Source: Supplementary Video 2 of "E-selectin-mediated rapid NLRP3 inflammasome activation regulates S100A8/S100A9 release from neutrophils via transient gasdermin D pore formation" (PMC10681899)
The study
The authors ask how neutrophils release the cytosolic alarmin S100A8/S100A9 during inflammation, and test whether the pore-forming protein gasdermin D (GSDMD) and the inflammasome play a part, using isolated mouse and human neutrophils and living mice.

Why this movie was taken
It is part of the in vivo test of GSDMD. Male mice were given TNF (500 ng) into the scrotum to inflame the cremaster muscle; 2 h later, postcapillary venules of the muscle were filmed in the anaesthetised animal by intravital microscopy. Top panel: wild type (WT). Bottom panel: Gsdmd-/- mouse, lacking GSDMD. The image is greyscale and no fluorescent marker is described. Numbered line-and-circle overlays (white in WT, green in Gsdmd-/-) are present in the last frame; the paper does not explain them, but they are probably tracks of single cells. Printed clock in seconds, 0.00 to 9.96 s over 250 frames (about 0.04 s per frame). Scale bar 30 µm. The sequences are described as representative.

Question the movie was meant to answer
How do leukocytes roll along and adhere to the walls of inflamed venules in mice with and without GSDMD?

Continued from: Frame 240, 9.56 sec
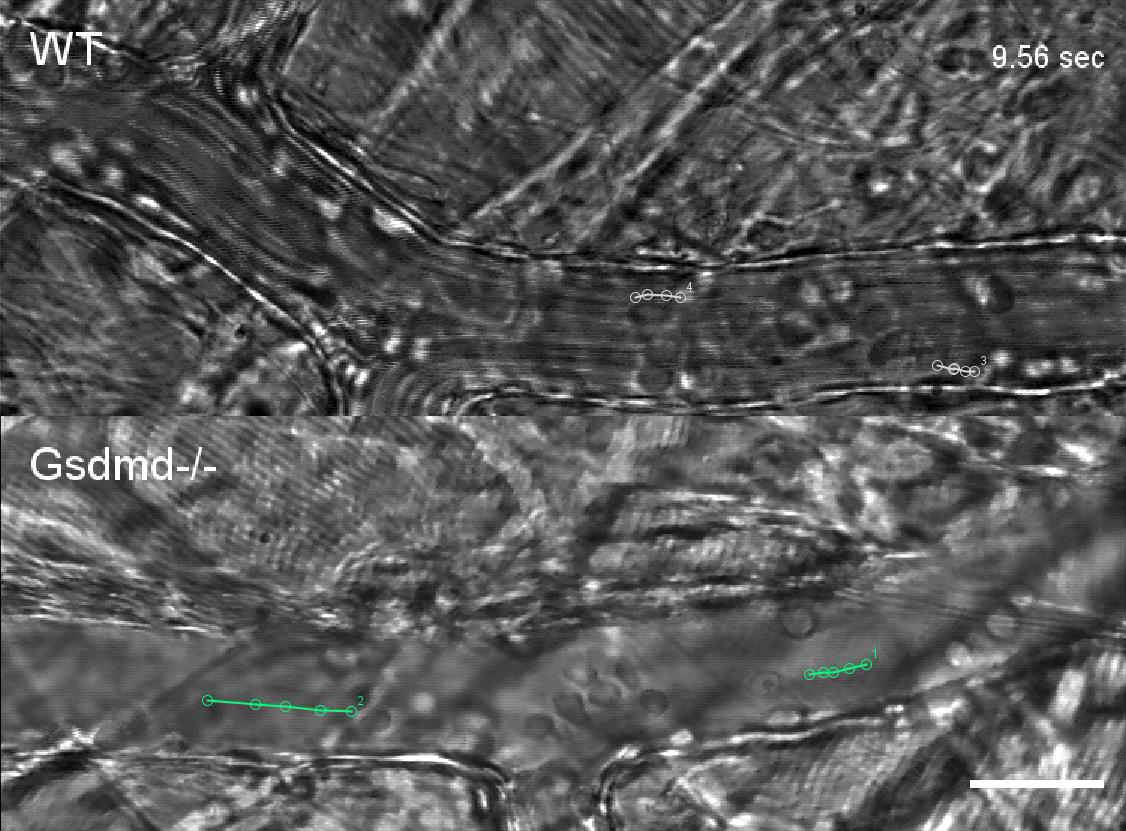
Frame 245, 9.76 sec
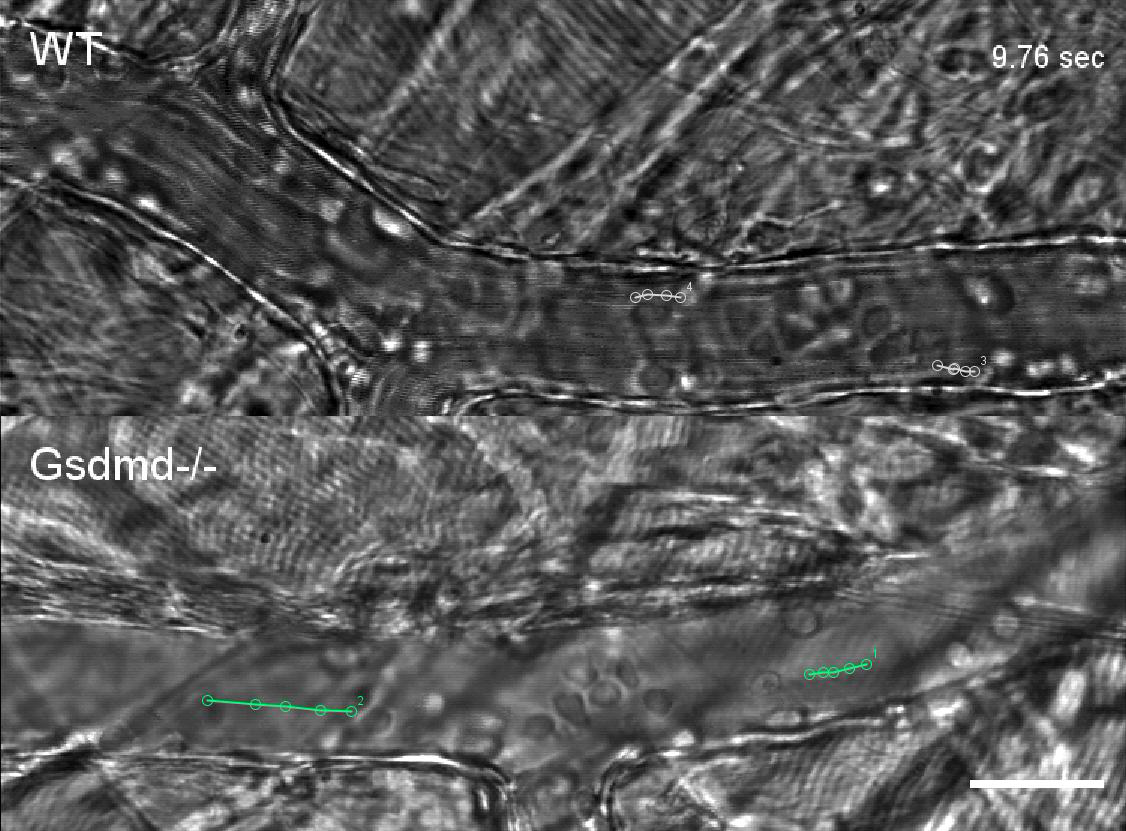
The WT endothelium keeps its leukocytes while blood streams between them. The bright cells along both walls before the junction stay put over 0.2 s. Beside one at the far wall, a curved outline emerges within about 0.1 s and then stays in place. The crowded group also becomes clearer, with more rounded profiles, and faint ones appear near track 4. A shift in focus probably reveals these cells, because none is seen travelling in. They overlie the middle of the lumen yet hold still against the flow, so they are probably bound to the parts of the tubular wall above or below the focal plane. A single plane therefore undercounts bound cells in either genotype.

In Gsdmd-/-, the side-branch cluster stays bound while leukocytes roll toward it. The track 2 cell and a second bright cell nearer the near wall each gain about 2 µm in 0.2 s, near 11 µm/s, with almost no tissue motion to account for it. The round cells downstream of the cluster shift by about 1 µm or less, compatible with slow rolling. The two venules still differ mainly in how many cells roll faster.

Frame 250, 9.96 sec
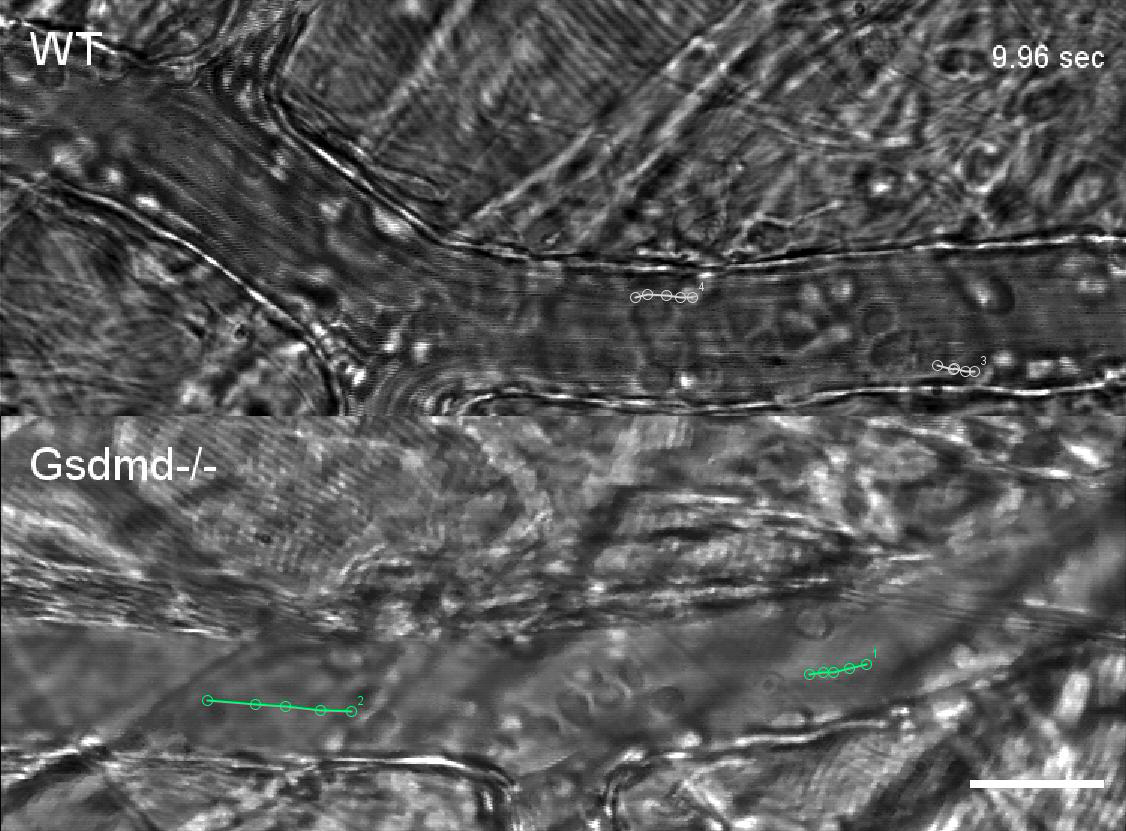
The WT endothelium still allows slow rolling beside firmly held leukocytes. Track 4 gains about 2.5 µm by the end, roughly 13 µm in all at about 3 µm/s, with its bright cell just ahead. The crowded group and the junction cells keep their places as blood streams past. The track 3 cell has crept on by several micrometres since its last point.

In Gsdmd-/-, the side-branch cluster blurs in a tissue jerk without visibly leaving. Two bright leukocytes roll up to it, gaining about 4 to 7 µm in this 0.2 s, faster than before, although one is now blurred. The cell that left the cluster advances about 2 µm, but half of that is the tissue's shift, so it is rolling at only about 5 µm/s.

Both venules thus show slow rolling and probable arrest, while Gsdmd-/- has many more cells rolling faster, from about 8 to over 20 µm/s. This fits weaker β2-integrin braking without GSDMD, possibly through reduced S100A8/S100A9 release. The movie measures neither release nor shear, and one venule of each genotype cannot establish the cause.

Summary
TNF-inflamed endothelium captures leukocytes, presumably mostly neutrophils. From other work, selectin bonds let them roll, partly active LFA-1 slows them, and fuller β2-integrin activation arrests them. Both venules already held cells at 0.00 s. The WT elongated cell and paired cells moved less than 1 µm along the wall in 10 s while blood streamed past, so they are probably arrested. The WT junction cells also kept their places.

WT also supported slow rolling. The track 4 cell covered about 23 µm, speeding up from 1 to 4 µm/s, and the track 3 cell crept about 10 µm at 1–2 µm/s. Part of track 3's drawn length is a tissue jerk.

In Gsdmd-/-, most of the side-branch cluster stayed bound, but one cell at its edge let go at about 6 s and rolled away. Track 1 crept at 3–7 µm/s. The track 2 cell slowed from about 20 to 8 µm/s on arrival, then rolled on to the end. Each track is only a 4 s sample with five points, so a track's end is not an arrest. At least five other cells, most of them not tracked, rolled at about 8–30 µm/s.

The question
The movie answers the question partly. WT leukocytes creep at 1–4 µm/s or appear arrested. Gsdmd-/- leukocytes also arrest and roll slowly (2.52, 5.28 s), so neither strictly requires GSDMD. About eight Gsdmd-/- cells roll, most of them faster (0.48–9.96 s). The only fast WT mover was a small unidentified body near 8.2 s. In TNF-treated cremaster venules, blocking S100A8/S100A9 raised rolling from 3.8 to 7.5 µm/s (PMC4411303), a change in the same direction.

One venule of each genotype, with unmeasured shear and variable focus, cannot establish a genotype difference. Ten seconds cannot prove firm arrest, and the movie does not test S100A8/S100A9 release.

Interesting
1. In Gsdmd-/-, a following cell slowed beside the track 1 cell by 3.76 s, kept pace for over a second, then jumped about 10 µm in 0.2 s and overtook it (4.92–5.12 s). Shielding from flow or L-selectin–PSGL-1 contact may have held it, and a breaking tether may have freed it. The overtaking is clear, but the cause is a guess. L-selectin blockade and membrane labelling could test it.

2. Bound cells cluster in both genotypes, but only the Gsdmd-/- cluster visibly lost a cell, after about 6 s almost still. Weak integrin activation could explain this, as could its exposed position. The release is clear, but one event says nothing about frequency. Longer movies of many branches, with ICAM-1 labelling and velocimetry, could test it.

3. Rhythmic jerks recur about every 0.64 s in WT and 0.48 s in Gsdmd-/-. Breathing is likely, since an anaesthetised mouse's heart usually beats much faster. Bound cells may therefore experience pulsatile strain or flow. The rhythm is clear, but any adhesive effect is speculative, and the rate difference may reflect anaesthesia. Controlled ventilation with synchronised imaging could test this.

